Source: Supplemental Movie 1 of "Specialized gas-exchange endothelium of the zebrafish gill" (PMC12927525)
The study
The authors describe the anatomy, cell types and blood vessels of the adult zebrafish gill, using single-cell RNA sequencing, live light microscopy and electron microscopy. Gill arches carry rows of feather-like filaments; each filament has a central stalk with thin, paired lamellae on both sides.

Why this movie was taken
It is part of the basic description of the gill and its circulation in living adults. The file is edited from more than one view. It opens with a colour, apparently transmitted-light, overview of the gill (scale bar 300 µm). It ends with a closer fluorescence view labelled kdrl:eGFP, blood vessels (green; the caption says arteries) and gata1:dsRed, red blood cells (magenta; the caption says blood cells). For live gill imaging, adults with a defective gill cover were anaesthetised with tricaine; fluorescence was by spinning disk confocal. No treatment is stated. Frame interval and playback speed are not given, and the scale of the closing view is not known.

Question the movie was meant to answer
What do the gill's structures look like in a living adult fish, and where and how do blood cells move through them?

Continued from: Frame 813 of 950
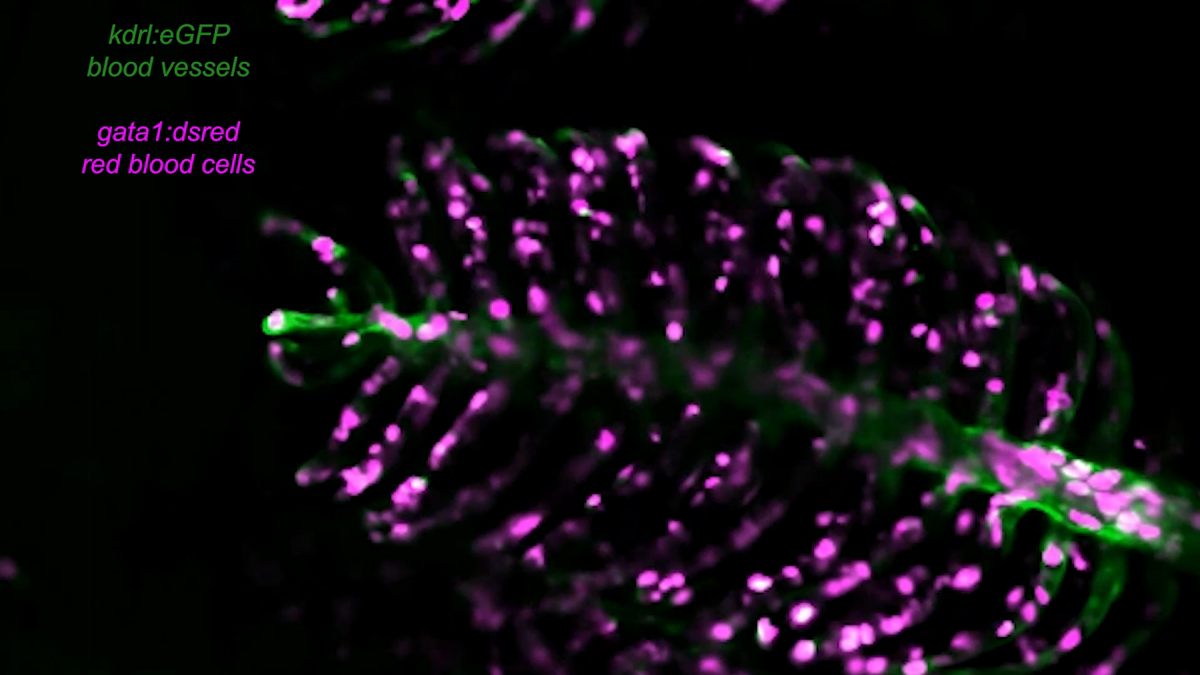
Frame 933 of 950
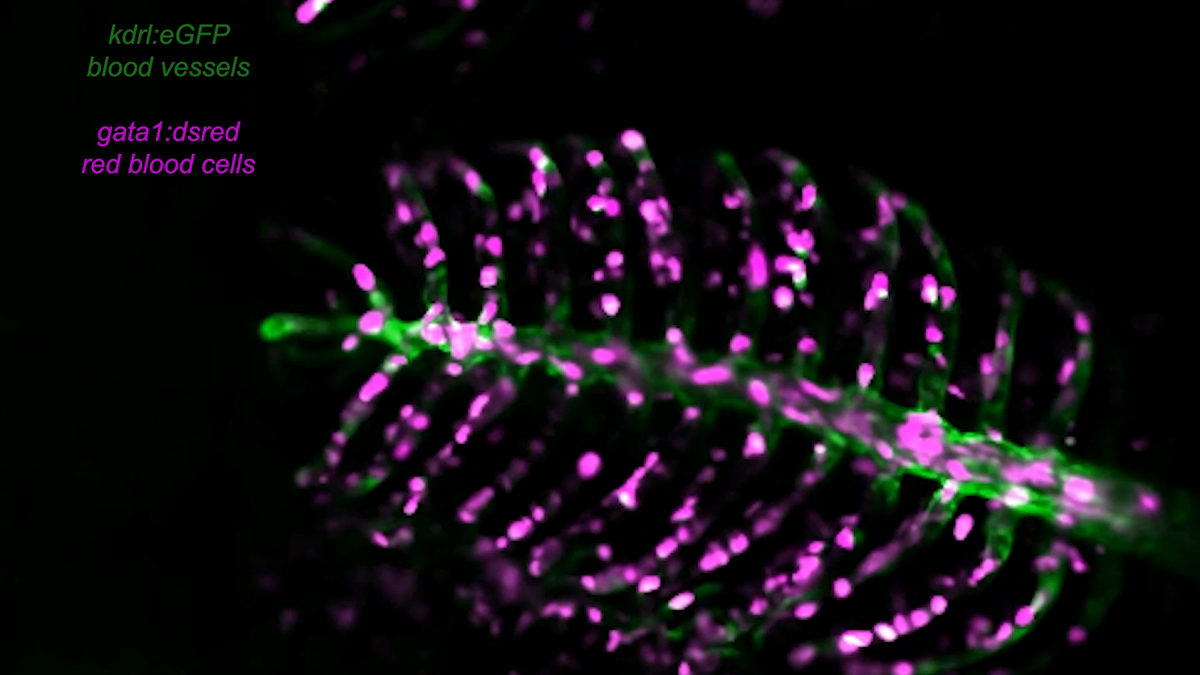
Blood runs up the trunk from base to tip and out into the lamellae on both sides, in pulses. The kdrl:eGFP-lined trunk is now sharp along nearly the whole filament, and its gata1:dsRed cells shift consistently tipward. In nine lamellae traced across both sides, cells travel outward from the stalk, whether near the base or near the tip. A vessel that brings blood in and feeds its lamellae is an afferent filament artery, so the trunk can now be assigned; the efferent return is not seen, probably because it lies at another depth.

About every 31 frames the whole filament jolts and recoils, four times in this stretch. Trunk cells move roughly twice as far per frame just after a jolt as late in the cycle, and lamellar files surge and then creep. This is probably the heartbeat; breathing cannot be excluded. At any phase trunk cells outpace most lamellar cells several-fold, which gives blood more time at the exchange surface. Cells also move more slowly in the outer trunk than near the base, and lie nearly singly there, as expected if the lamellae draw off blood.

A few points, including one beside a stalk junction and one in a lamella, barely move: probably lodged cells, or autofluorescence. The tip knob fills and empties many times while its eGFP wall stays bright, so cells visit it repeatedly.

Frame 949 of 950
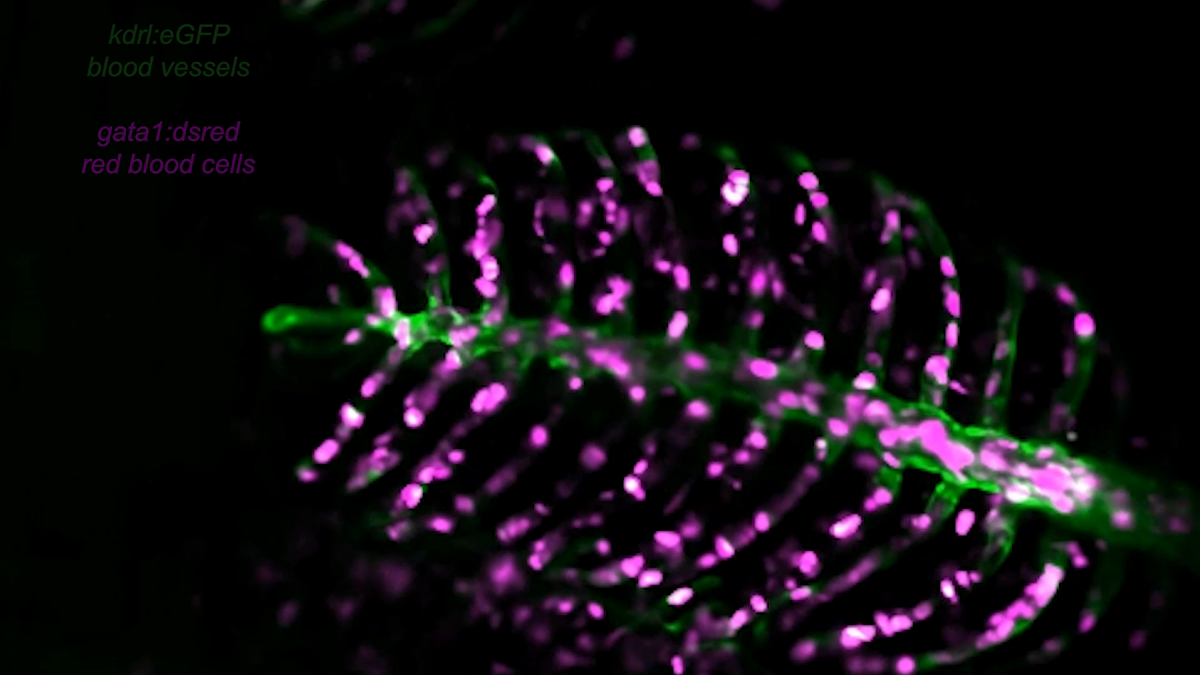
Red cells keep entering the lamellae from the trunk, but unevenly, so they are not spread steadily across them. As the filament recoils from its last jolt, a lamella near the base goes from separate gata1:dsRed cells to a packed file. A tight cluster appears at another lamellar margin and then stays put while cells around it turn over, probably a brief jam in a narrow channel. Elongated cells sit at the mouths of neighbouring lamellae, turned across the trunk. Given the outward travel along these lamellae, they are most likely cells leaving the trunk, which supports parallel feeding from one afferent artery.

One lamellar point stays anchored while its tail-like extension shrinks, which fits a lodged cell better than a fixed autofluorescent object, though defocus could also trim it.

The tip knob fills with dsRed and empties twice. In the clearest case a long cell lies in the vessel leading to the knob, reaches its end, and is gone by the next view, without reappearing on the way back. That favours a vessel turning out of focus over a blind end with to-and-fro movement. In zebrafish generally, the afferent artery forms a loop toward the filament tip that drains into the efferent artery (PMC12517346), which would fit. The movie shows delivery clearly, but not the return side.

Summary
The adult zebrafish gill delivers blood in pulses, up filament trunks and out into many thin lamellae, placing red cells close to the water. In transmitted light, haemoglobin tinted the filament stalks deeply and their lamellae faintly. The opening (to about 170) is a still image, but after the zoom (about 200–301) the gill sways by a few micrometres roughly every nine frames. In fluorescence (311–507), kdrl:eGFP outlined stalk vessels and some lamellar margins, and gata1:dsRed cells streamed from base to tip in the sharp stalks, with small jolts about every 29 frames. A single unlabelled filament (about 507–801) showed plate-like lamellae and a changing blood column, and jolted about every 40 frames. In the closing view (791–949), cells ran tipward in the trunk and outward in lamellae on both sides. The filament jolted about every 31 frames, and flow surged with each jolt, probably with the heartbeat. The trunk is therefore an afferent artery. In zebrafish generally an efferent artery drains each filament (PMC12517346); this movie does not show it.

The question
The movie answers most of the question. It shows the structures: filaments joining a common axis (1, 253), a stalk with paired lamellae (581, 715), and a kdrl:eGFP-lined trunk with repeated branches into lamellae on both sides (933, 949). It also shows how cells move: base to tip along the trunks (331–485, 813–949) and outward along the lamellae (813–949). Trunk cells move about twice as fast just after each jolt as late in the cycle, and several-fold faster than most lamellar cells. A few cells pause or lodge. The real frame interval is not given and the rhythms differ between clips, so absolute speed and beat rate remain unknown. Heartbeat is the likeliest driver, but breathing cannot be excluded, and the return through efferent vessels is not seen.

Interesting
1. The eGFP-lined tip knob repeatedly gains and loses dsRed (813–949). Cells reach its end and vanish without being seen to return (935–939), so it is probably a vessel turning toward the efferent side, though a blind end is not ruled out. I am confident that cells reach it, and moderately confident of the turn. Fast volumetric imaging with an injected plasma tracer would show the route.

2. Lamellar flow is pulsed and uneven: files surge with each jolt, then creep, and some cells lodge while neighbours pass (813–949). Narrow channels, or pillar cells adjusting them, could share out flow; anaesthesia could also slow it. I am confident in the pulsing and the lodging, but not in their control. Recording the heart and the gill together at a known frame rate, across tricaine doses and with vasoactive drugs, would test this and separate heartbeat from breathing.

3. kdrl:eGFP is strong in trunks and at some lamellar margins but weak across lamellar sheets (311, 321, 949). In adult zebrafish, a kdrl reporter is reported only in the endothelium of the outer marginal channel within the lamella, not in pillar cells (PMC12517346), which matches. I am fairly confident in the pattern, though thin walls or focus could contribute here. Imaging this line with a pillar-cell reporter would settle it.

